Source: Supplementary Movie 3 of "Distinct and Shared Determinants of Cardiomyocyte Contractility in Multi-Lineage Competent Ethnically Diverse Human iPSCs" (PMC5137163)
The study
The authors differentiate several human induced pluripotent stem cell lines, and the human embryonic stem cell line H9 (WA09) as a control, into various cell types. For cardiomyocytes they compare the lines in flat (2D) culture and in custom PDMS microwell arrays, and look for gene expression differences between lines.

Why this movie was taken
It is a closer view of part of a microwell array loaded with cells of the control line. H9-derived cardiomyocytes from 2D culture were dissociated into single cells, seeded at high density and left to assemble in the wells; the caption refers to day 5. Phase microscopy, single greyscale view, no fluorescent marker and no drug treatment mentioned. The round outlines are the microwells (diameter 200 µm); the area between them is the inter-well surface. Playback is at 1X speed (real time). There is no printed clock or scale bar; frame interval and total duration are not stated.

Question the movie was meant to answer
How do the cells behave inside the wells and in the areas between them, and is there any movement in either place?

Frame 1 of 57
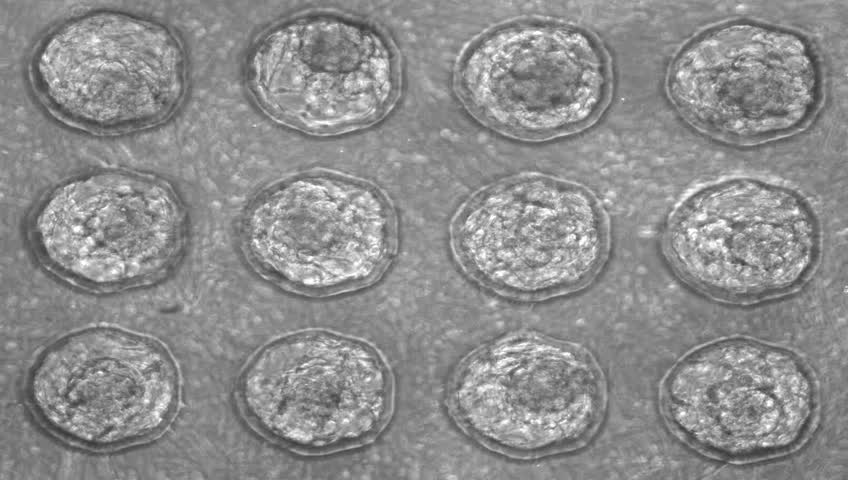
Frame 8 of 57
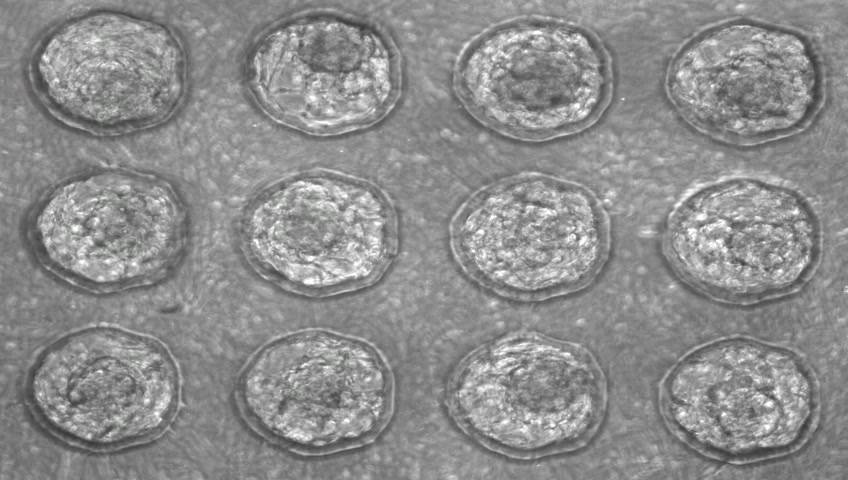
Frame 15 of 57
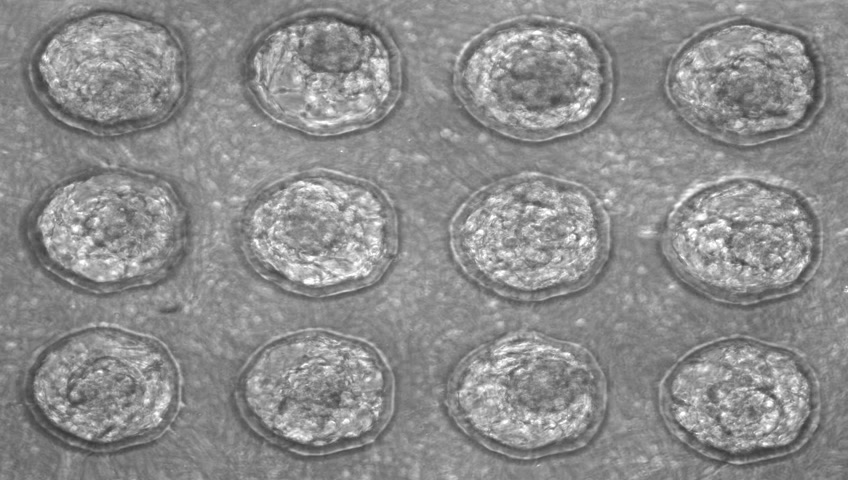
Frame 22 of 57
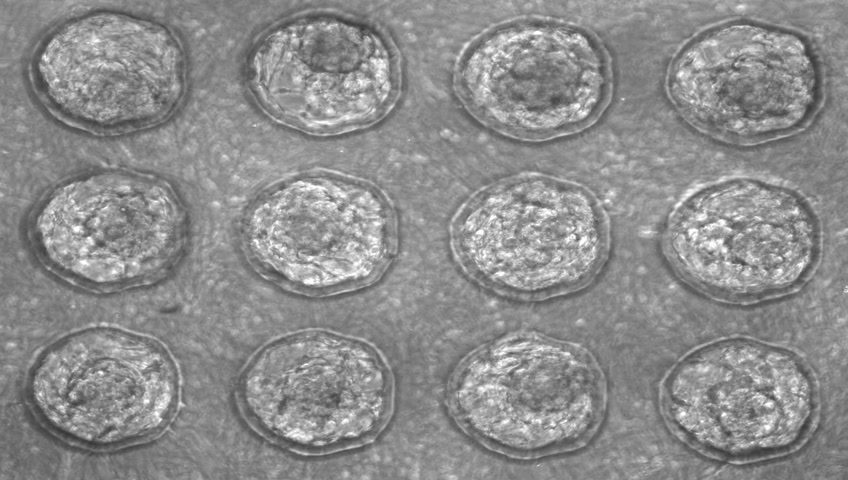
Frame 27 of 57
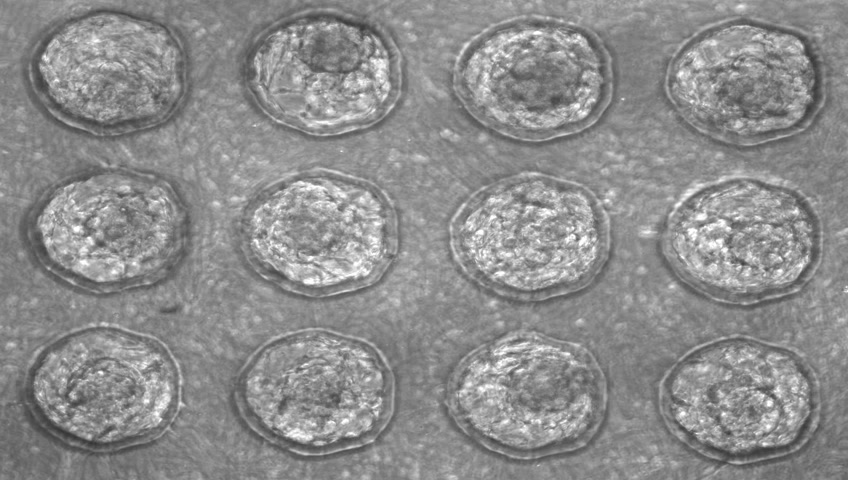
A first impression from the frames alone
Patches of tissue between the wells move in step with the nearest well. Seen in the frames: cells outside the first top-row well shift toward the first column by up to about 2 µm with that well's beats, and stay nearly still when only the far side beats (33-43, 55). Most other surface stays still, which argues against stage shake. Inference: these patches are either contracting cardiomyocytes outside the wells or passive tissue tethered to an aggregate across its rim. Either would be a mechanical link between wells and a candidate route for coupling.

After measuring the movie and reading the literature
Cell sheet between wells tugged at beating rim
In an array of tiny wells holding beating human heart-cell clumps, part of the cell layer between wells is pulled about 2 micrometres on each beat toward one well's edge, in time with six wells and not only the nearest one.

The movie cannot say what the moving cells are or whether they link wells: that needs staining, cutting the sheet, or calcium imaging. What it does show is real motion between wells. Outside the lower-right edge of the first top-row well the surface layer shifts left by about 1.3 pixels (roughly 1.7 µm) on each beat. It moved in 16 of 16 left-side beats and stayed put in 9 of 10 beats of the right column alone; the exception, frame 31, coincides with a weak left-side beat. The shift repeats in two halves of the beats and is absent when rest is compared with rest. Far rims and specks stay still, although tracks at the nearest rim and at one piece of debris carry some beat signal.

'In step with the nearest well' needs narrowing. The patch follows that well (|r| 0.94), but six of twelve wells, the two left columns, follow it at 0.79-0.96, and well 22 is as close as any. The right column has its own rhythm. The two smaller patches do track their adjacent wells (0.91 and 0.97).

Direction gives the best clue to cause. Surface cells converge on the rim from right, below and left, and the aggregate inside moves out to the same place. Convergence on the rim is strong (-0.09 to -0.15) and survives resampling and three window sizes; farther out the sheet is stretched. That resembles a contraction centre in an attached sheet (PMC5583397). One test went against me: with small circles clear of the rim, the surface just outside does not shorten. So the convergence sits on the rim itself, where two layers moving oppositely could look the same. I keep rim-crossing contractile tissue dragging a passive sheet as the likeliest reading, at about 55%, with a passive tether to the aggregate second. It is one site in one movie.

In S2, 5 of 6 of the strongest gap points track wells beyond a best-of-all-wells null and 1 does not; 4 of 6 match one of their two nearest wells. S4, with a nearly bare surface, shows none; S1 has no wells.

The paper knows the layer: it forms on over-seeding and is called troponin-T negative, though Fig. 4b shows one positive strand entering the gap. I found no mention of its motion. Passive motion around contraction centres is known, as is synchronisation through fibroblasts. What is left is practical: wells under a shared sheet may not be independent, which remains untested.

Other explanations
1. Passive tether to an aggregate contracting inside the well (about 25%). For: displacement decays away from the rim, and no shortening is found outside it. Against: aggregate material near that rim moves outward to it; but depth is unknown.
2. Contracting cardiomyocytes spread through the patch itself (about 12%). For: Fig. 4b strand; one weak convergent spot at (220,165), -0.017, interval -0.025 to -0.009. Against: the patch body is stretched or neutral, and the paper calls the 2D layer troponin-T negative.
3. Optical or compression artefact (about 7%). For: rim refraction; some debris and near-rim tracks carry a weak signal. Against: texture up to 50 px from the rim moves reproducibly; the patch ignores 9 of 10 right-only beats; surface in S4 stays at 0.054 px beside an aggregate at 0.753 px.
4. Stage shake or PDMS deformation (about 1%). Against: opposite directions around the sink, far rims still.

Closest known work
Nearest: PMC5583397 (opened): optical flow of iPSC cardiomyocyte cultures; contraction centres surrounded by passively moving layers, separated by convergence, checked with myosin. Same phenomenon and test; differs in being flat culture. Left as new: the same pattern at a microwell rim, with the sheet outside the well pulled, and at most a hint that wells are not independent.
PMC3123623 (opened): cardiomyocytes in microchambers synchronise through fibroblasts; single mouse cells, electrical recording.
PMC517946 (opened): cardiomyocytes in agar chambers synchronise after contact through microchannels.
PMC8313529 and PMC8178324 (abstract only): mechanical communication between spheroids; synchronous clusters in agarose chambers.

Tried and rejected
Shortening of the surface outside the rim: seen with 12-px circles, not with 7-px circles clear of the rim; withdrawn. 'S2 gap points often do not match the nearest well': narrowed, since 4 of 6 match one of the two nearest. 'Six or more wells' and seven left wells: now counted as 6 of 12. Lag analysis for propagation: peak at zero lag, frame rate too low to order wells. Nearby debris and the adjacent rim as still references: noisy or mixed with cells. Rolling-median baseline displaced some rest frames, so frame claims use raw displacement. Searches for aggregates in separate microwells coupled by an inter-well sheet found none.

